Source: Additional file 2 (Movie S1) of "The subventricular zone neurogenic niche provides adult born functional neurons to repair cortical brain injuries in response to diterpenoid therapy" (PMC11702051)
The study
The authors injure the motor cortex of adult mice, give the diterpene EOF2, an activator of novel protein kinase C, and study neurons newly generated from the subventricular zone (SVZ). They also test in cultured cells how EOF2 acts on the signalling protein neuregulin 1 (NRG1).

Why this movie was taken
It belongs to the time-lapse test on neural progenitor cells isolated from the SVZ of 7-day-old mice, grown attached and transfected with mCherry-NRG1-eGFP. This is membrane-bound NRG1 with mCherry at the N-terminal side and eGFP at the C-terminal end. Colours show the mCherry/eGFP ratio on a red-to-blue scale in intensity-modulated display, so they are not separate dyes; red is presumably the high end. Images were taken every 2 min. The text cites this file for cells given 5 µM EOF2; the file's own caption does not state the treatment, and the companion movie is the control. Single panel; no clock or scale bar is visible in the frames seen, and the time of EOF2 addition is not stated.

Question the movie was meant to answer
Does the mCherry/eGFP ratio in the cell change over time with EOF2, and if so, how and where?

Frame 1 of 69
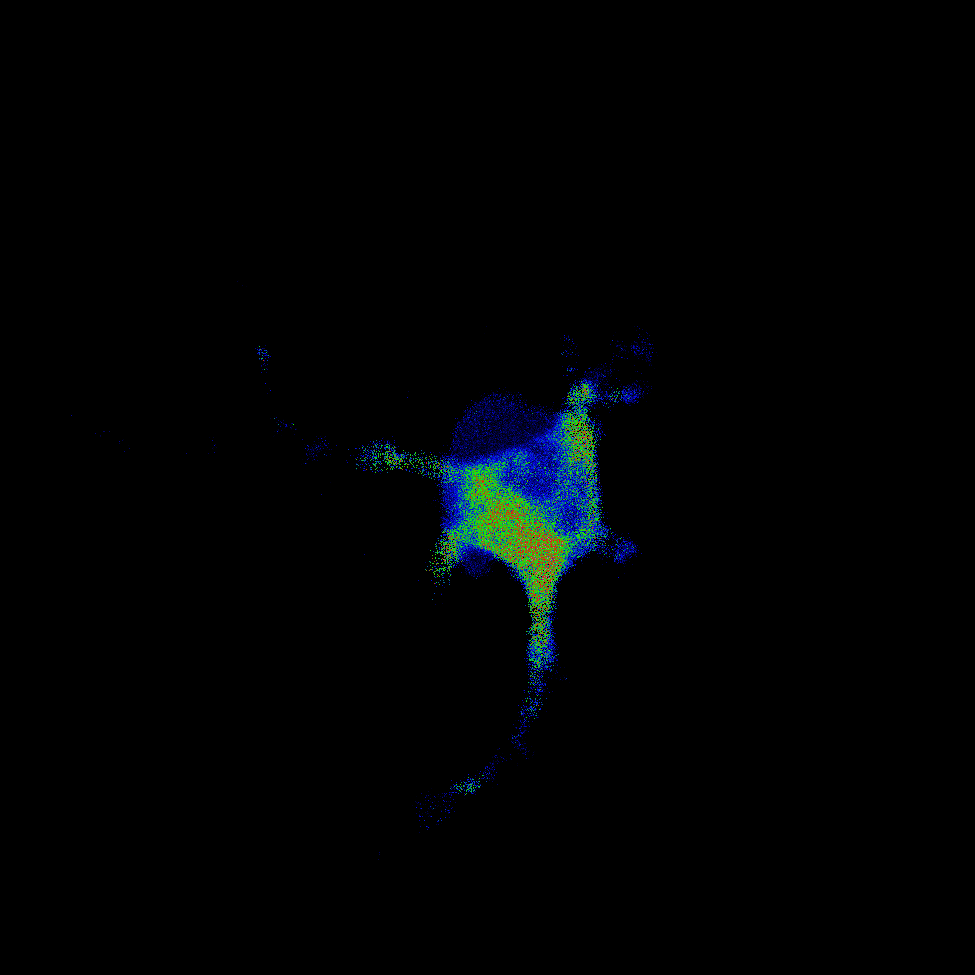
The cell is a neural progenitor from the postnatal SVZ, making tagged neuregulin 1 as a single-pass membrane precursor. The mCherry end carries the signalling part, which faces the lumen of secretory compartments and then the outside, while the eGFP tail stays in the cytosol. In other cells, metalloproteases such as ADAM17 cut NRG1 close to the membrane, and PKC phosphorylation of the tail can promote that cut; the freed ectodomain then activates ErbB receptors on nearby cells. If EOF2 drives shedding here, mCherry should leave with the ectodomain while eGFP stays behind, so the ratio should fall.

At the start the cell is spread and multipolar, with several short processes and one long, curved one. The ratio is already uneven: it is highest in a band across the soma running into the base of the long process, with a second high area along the opposite flank. These are probably pools rich in uncut precursor, perhaps in the secretory pathway, though acidic compartments that dim eGFP would also raise the ratio. The lower-ratio area between them may be over the nucleus. Signal is too sparse in the distal processes and in the faint rounded lobe beside the soma to judge cleavage there. One frame cannot show whether shedding has begun.

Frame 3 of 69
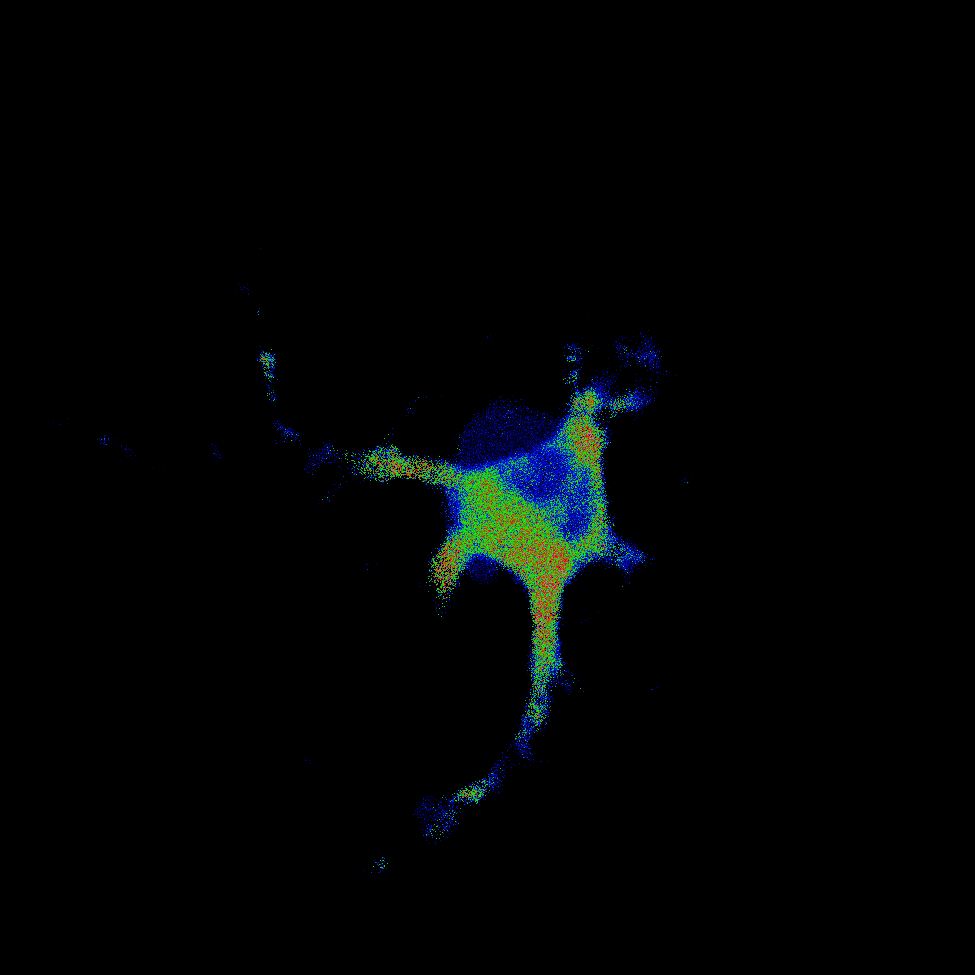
The cell does not yet show the fall in mCherry/eGFP that net ectodomain loss should give. Over these 4 minutes the ratio holds in the somatic band and rises in the processes, mostly in the last 2 minutes. High values now reach farther down the long process, and they strengthen in the two processes on the side of the soma opposite the high-ratio flank, and at the top of that flank. The low area that may lie over the nucleus and the faint rounded lobe stay low.

Uncut precursor moving outward in vesicles could raise the ratio in a process, and motor-driven transport in other neural cells is fast enough. However, nearly all the processes gain signal together, and thin distal stretches appear at the same time, so a small focus shift toward the substrate is at least as likely. If shedding has begun, it is too slight to see here or is offset by new supply.

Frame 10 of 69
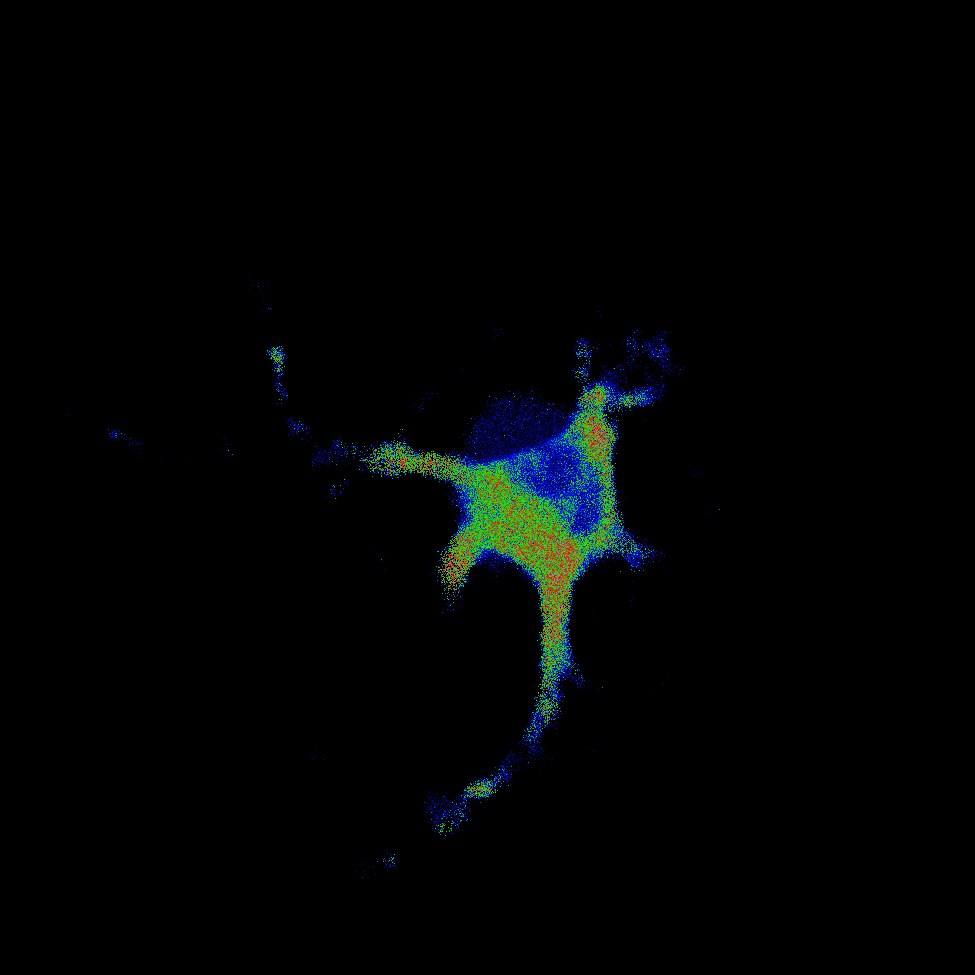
The cell still keeps its tagged NRG1 pool without a lasting fall in mCherry/eGFP, about 18 minutes into the recording. The ratio in the processes drops partway through this interval, recovers within about 2 minutes and ends close to where it began, while the somatic band into the long process and the opposite flank stay high. Shed ectodomain would not return, and new synthesis could hardly refill every process that fast. Because thin distal stretches fade and reappear along with the ratio, focus changes are the likelier cause, which also weakens outward transport as the reason for the earlier rise.

The cell holds its multipolar shape, and its long process does not visibly extend or retract. Only a small, low-ratio lobe between that process and the neighbouring short one shrinks and does not recover, probably a thin membrane veil retracting. Either EOF2 is not yet acting, or any cleavage is too small or too well balanced by supply to register.

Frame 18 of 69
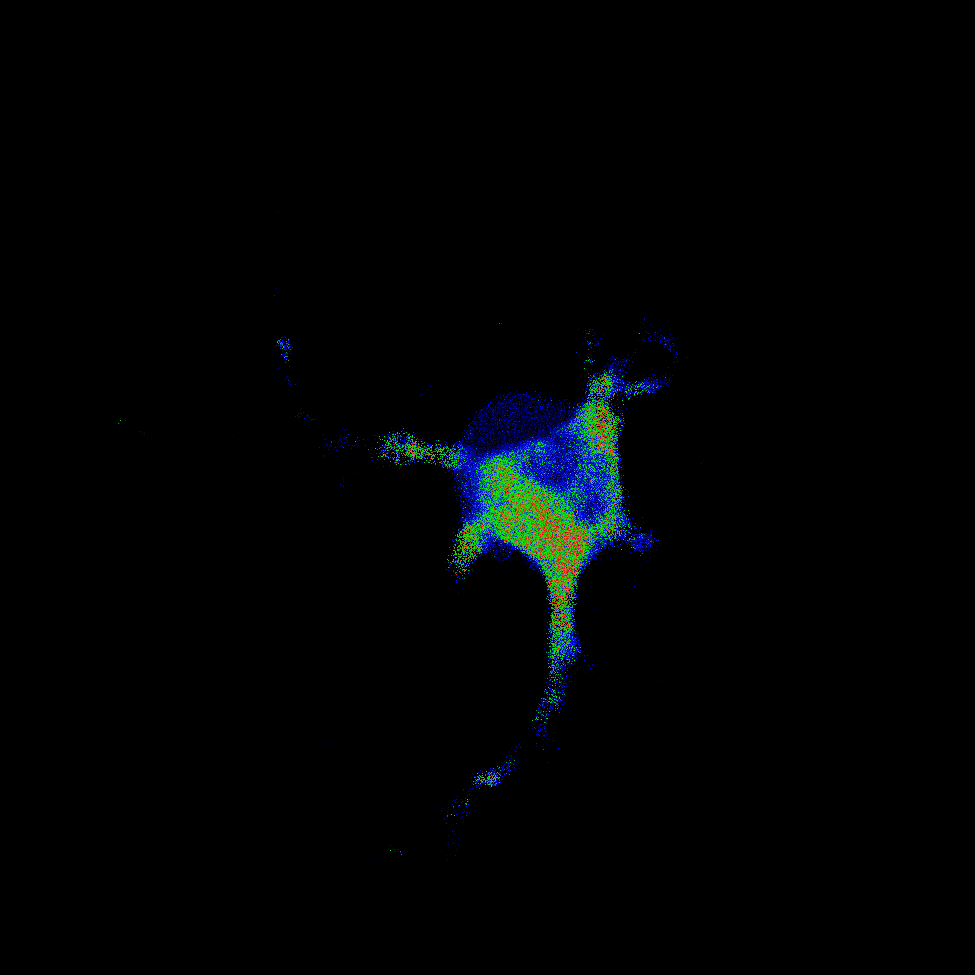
The progenitor's processes end this interval with a lower mCherry/eGFP ratio than at its start, while the somatic band running into the long process stays high. This could be the first sign of ectodomain loss at the periphery, where more NRG1 should sit at the surface within reach of proteases, with the perinuclear precursor spared. However, the decline is not steady: the ratio in the processes dips, climbs to a brief peak about 8 minutes in, then falls over the last 8 minutes, most clearly in the final 2.

The fall comes as the processes look thinner and distal stretches fade, and the peak came as faint ones appeared, so focus still explains much of it. A focal plane moving up from the substrate would also leave the thicker soma well seen. Only a drop that persists would favour shedding. The cell keeps its processes, so neither reading requires them to retract.

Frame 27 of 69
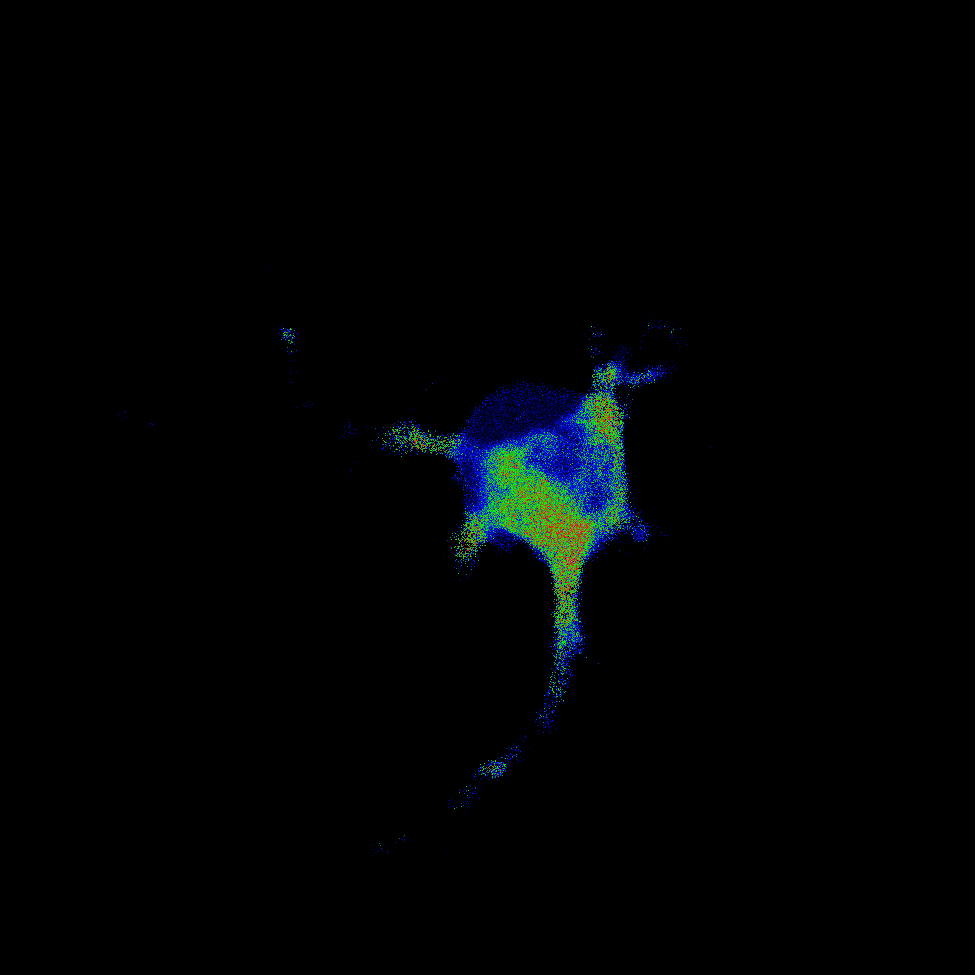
The progenitor still shows no clear, lasting loss of mCherry over eGFP, now about 52 minutes into the recording. The low ratio that ended the last interval does not persist: within 2 minutes the ratio rises again in all the main processes and in the top of the opposite flank, drops by 6 minutes, partly recovers, then drifts down to about its starting level. This weakens my suggestion that the earlier fall was the first ectodomain loss, since cleavage cannot reverse and resupply would hardly reach every process at once. Focus or detection fluctuations fit better.

The band from the soma into the base of the long process stays high throughout, so the probable pool of uncut precursor is largely intact. The long process and its neighbours may end slightly lower than before, but by no more than these swings. Slow shedding at the periphery, offset by delivery from the soma, remains possible but unproven. The cell keeps its processes.

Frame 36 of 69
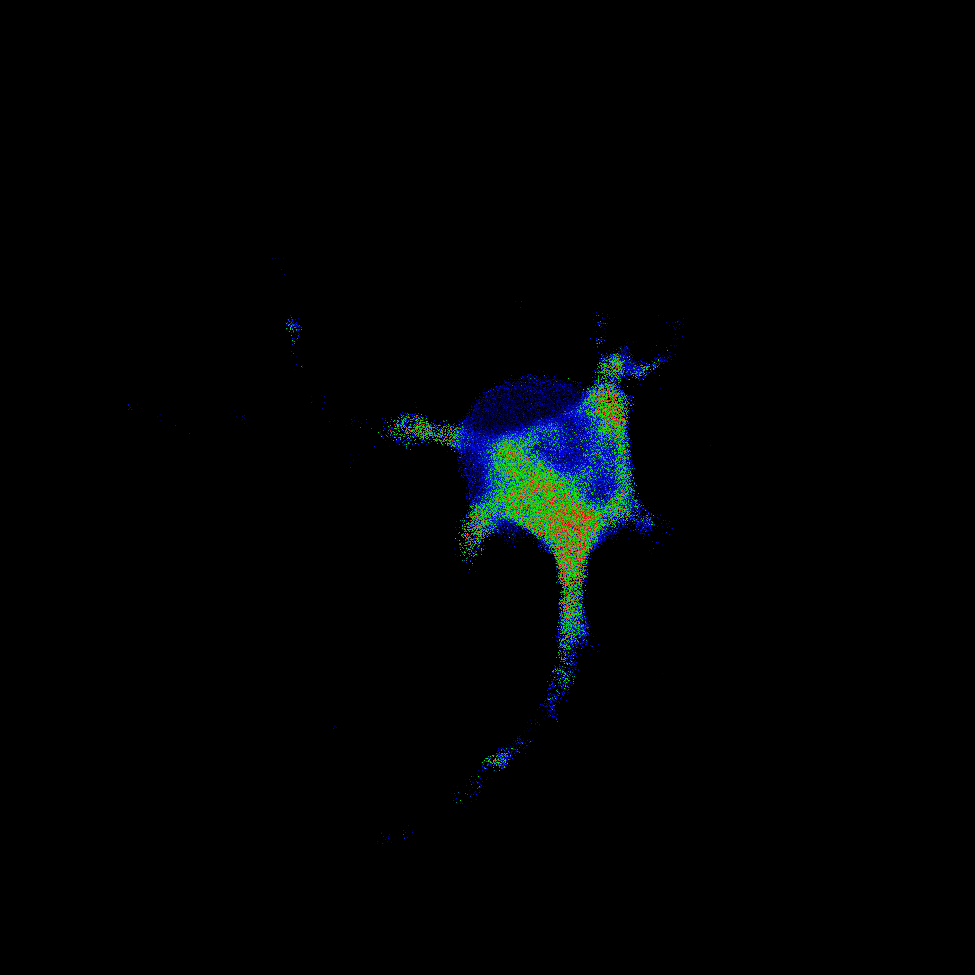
The progenitor keeps most of its tagged NRG1 uncut as far as this ratio can show: about 70 minutes into the recording, the mCherry/eGFP pattern is close to that of 18 minutes earlier. The ratio falls three times, about 4, 10 and 16 minutes into the interval, and each time recovers within 2 minutes. The last two falls are the deeper, and the high area in the somatic band shrinks too, so the soma is not always spared. A burst of shedding could not be undone so fast in soma and processes together. Between falls, though, the long process stays about a quarter below its best moments of the first 40 minutes, so a modest peripheral loss is not excluded.

During the deeper falls the thin processes nearly vanish, while the faint rounded lobe holds its value and the soma's outline looks rounder. That fits a focal plane passing above the substrate-hugging processes into the cell's domed upper part, so the lobe is probably a raised part of the cell. The low-ratio area between the somatic band and the opposite flank stays in place and remains the likelier nuclear site. Slow shedding matched by new precursor remains possible.

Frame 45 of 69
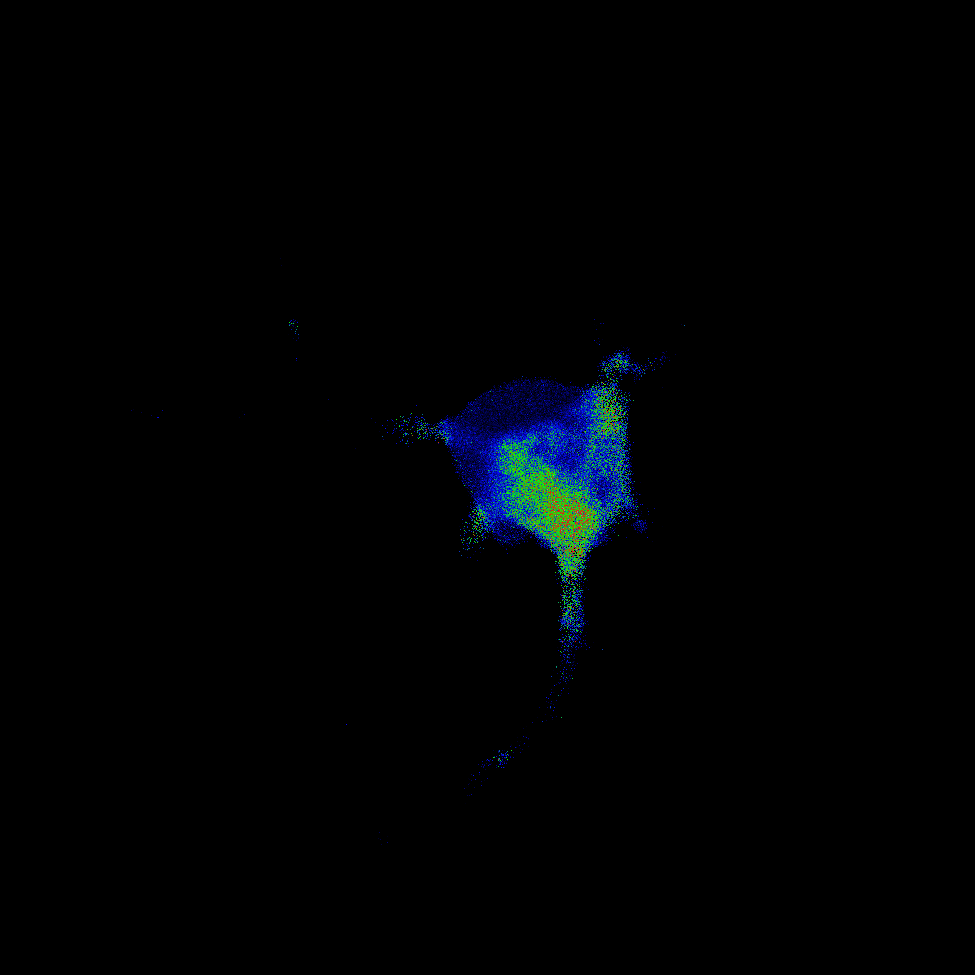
The progenitor still holds most of its tagged NRG1 without a lasting loss of mCherry relative to eGFP, about 88 minutes into the recording. The ratio in the processes and opposite flank first rises slightly, then falls at about 6 and 10 minutes, recovering within 2 minutes each time; it is close to its starting pattern at 12 to 14 minutes, then falls again and stays low for the last 4. The low ending is therefore not evidence of shedding: 4 minutes earlier, the somatic band, long process and short processes were as high as at the start, too complete a recovery for cleaved ectodomain to be replaced.

As the processes dim, the faint lobe stays and low-ratio cytoplasm along the soma's edge between processes becomes easier to see, as expected if focus rises into the cell body. The fairest test compares the well-focused moments, and across this interval these show little net change. Slow cleavage balanced by delivery of new precursor remains possible. The processes dim but do not clearly retract.

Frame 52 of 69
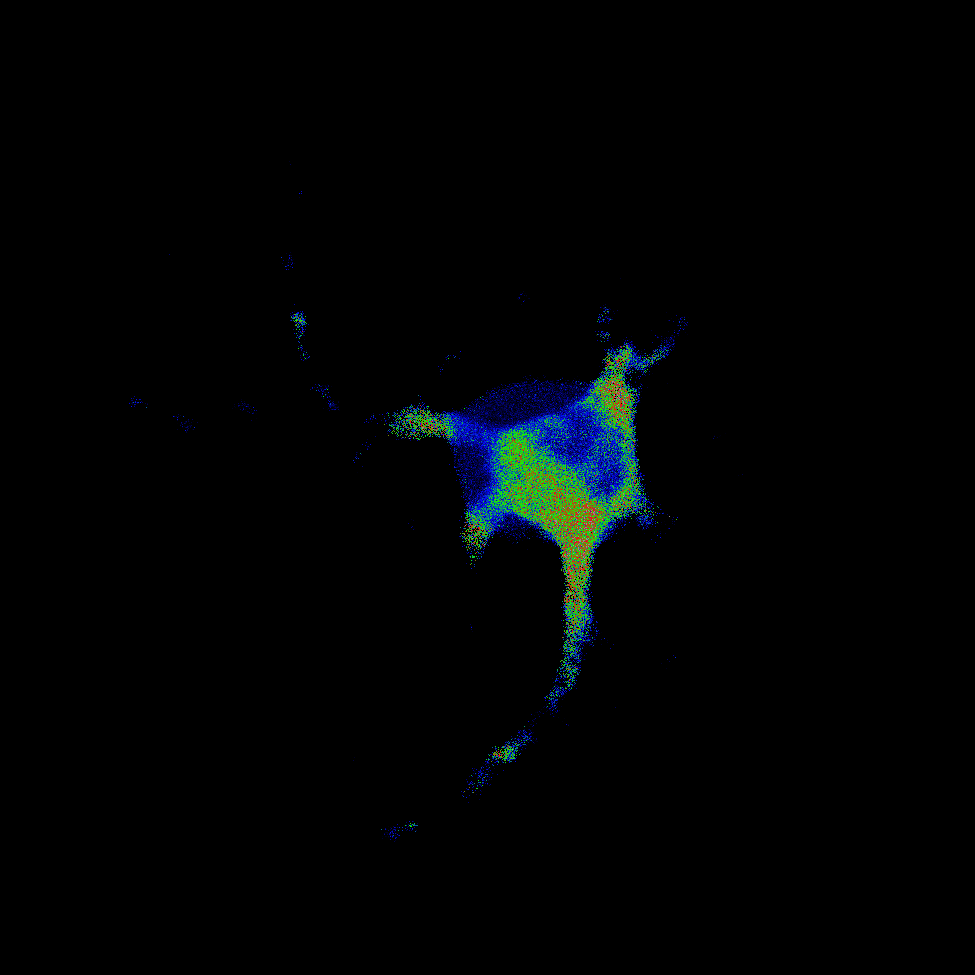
The progenitor regains a high mCherry/eGFP ratio throughout its processes and holds it for the last 4 minutes, reaching about 102 minutes with no sign of accumulated ectodomain loss there. The low state that ended the previous interval reverses within 2 minutes, returns 2 minutes later, then gives way to a rise that is complete by about 10 minutes. Cleavage cannot reverse, and new precursor could hardly fill the soma, long process and short processes together so quickly. A swelling far along the long process regains signal without moving, so the arbor is probably back in focus. The processes now read somewhat higher than in the well-focused moments since about 44 minutes.

The lasting change is in the cell's edge. A low-ratio veil between the two short processes on the side away from the opposite flank widens about threefold in area between the well-focused moments at 90 and 102 minutes, while the rounded lobe flattens and loses about a fifth of its area. The cell is probably spreading thin cytoplasm between neighbouring processes. The veil's low reading could mean little mCherry-bearing precursor, cleaved tails, or simply weak signal. The low-ratio area between the somatic band and opposite flank is sharp again and remains the likelier nuclear site.

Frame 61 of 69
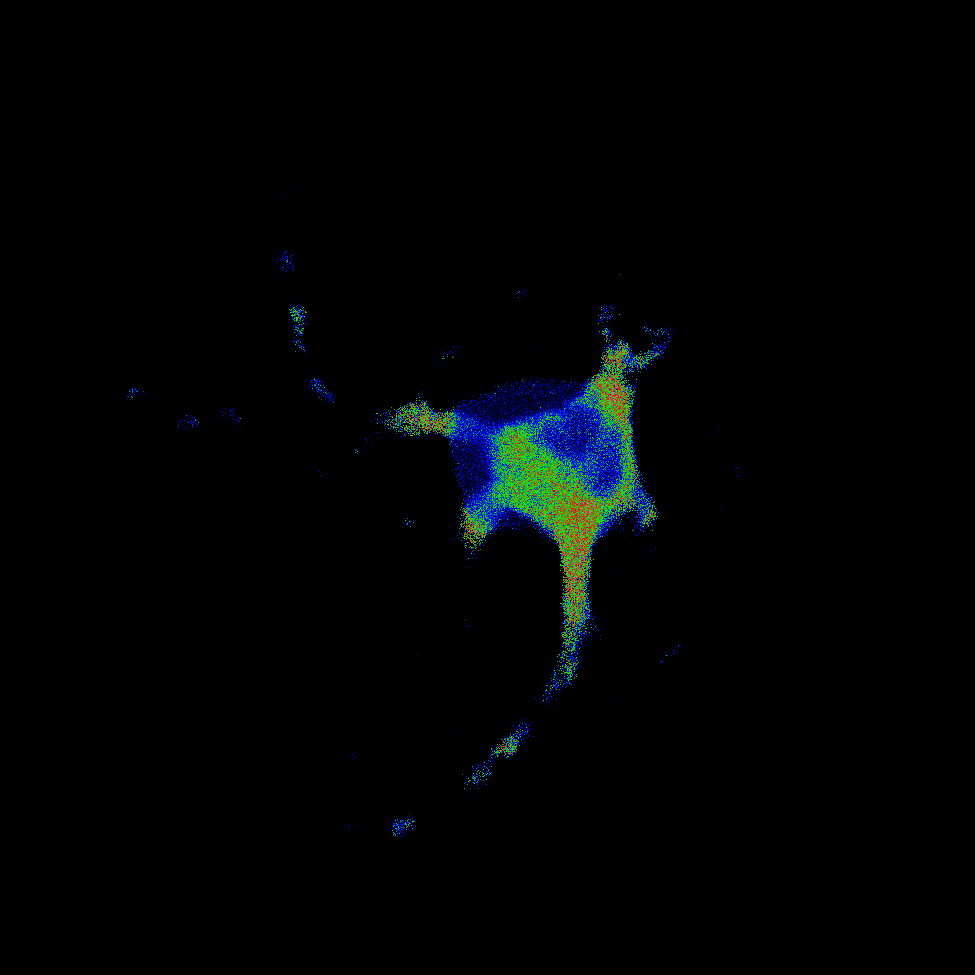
The progenitor returns to a high mCherry/eGFP ratio after each of two brief falls in this interval, at about 106 and 118 minutes, and reaches 120 minutes without visible net ectodomain loss. In both falls the whole arbor dims, the somatic band least, and recovers within 2 minutes, so refocusing remains likelier than cleavage and replacement. Between them, from about 108 to 116 minutes, the long process holds steady and slightly above its starting level. Cleavage matched by delivery of new precursor could still hide in a constant ratio.

Two changes are local. At the end of the opposite flank nearest the long process, a sparse, forked tip draws together at about 114 to 116 minutes into a compact knob whose ratio rises, and after the second fall it is still compact and high. Because the other processes read the same at 114, 116 and 120 minutes, focus is a poor explanation. The cell is probably pulling in fine protrusions, gathering NRG1-bearing membrane or vesicles at the tip, though denser signal may also make the ratio easier to read. The rise is opposite to what shedding would give. At the flank's top, a side branch that ended as a straight filament now hooks back at its tip.

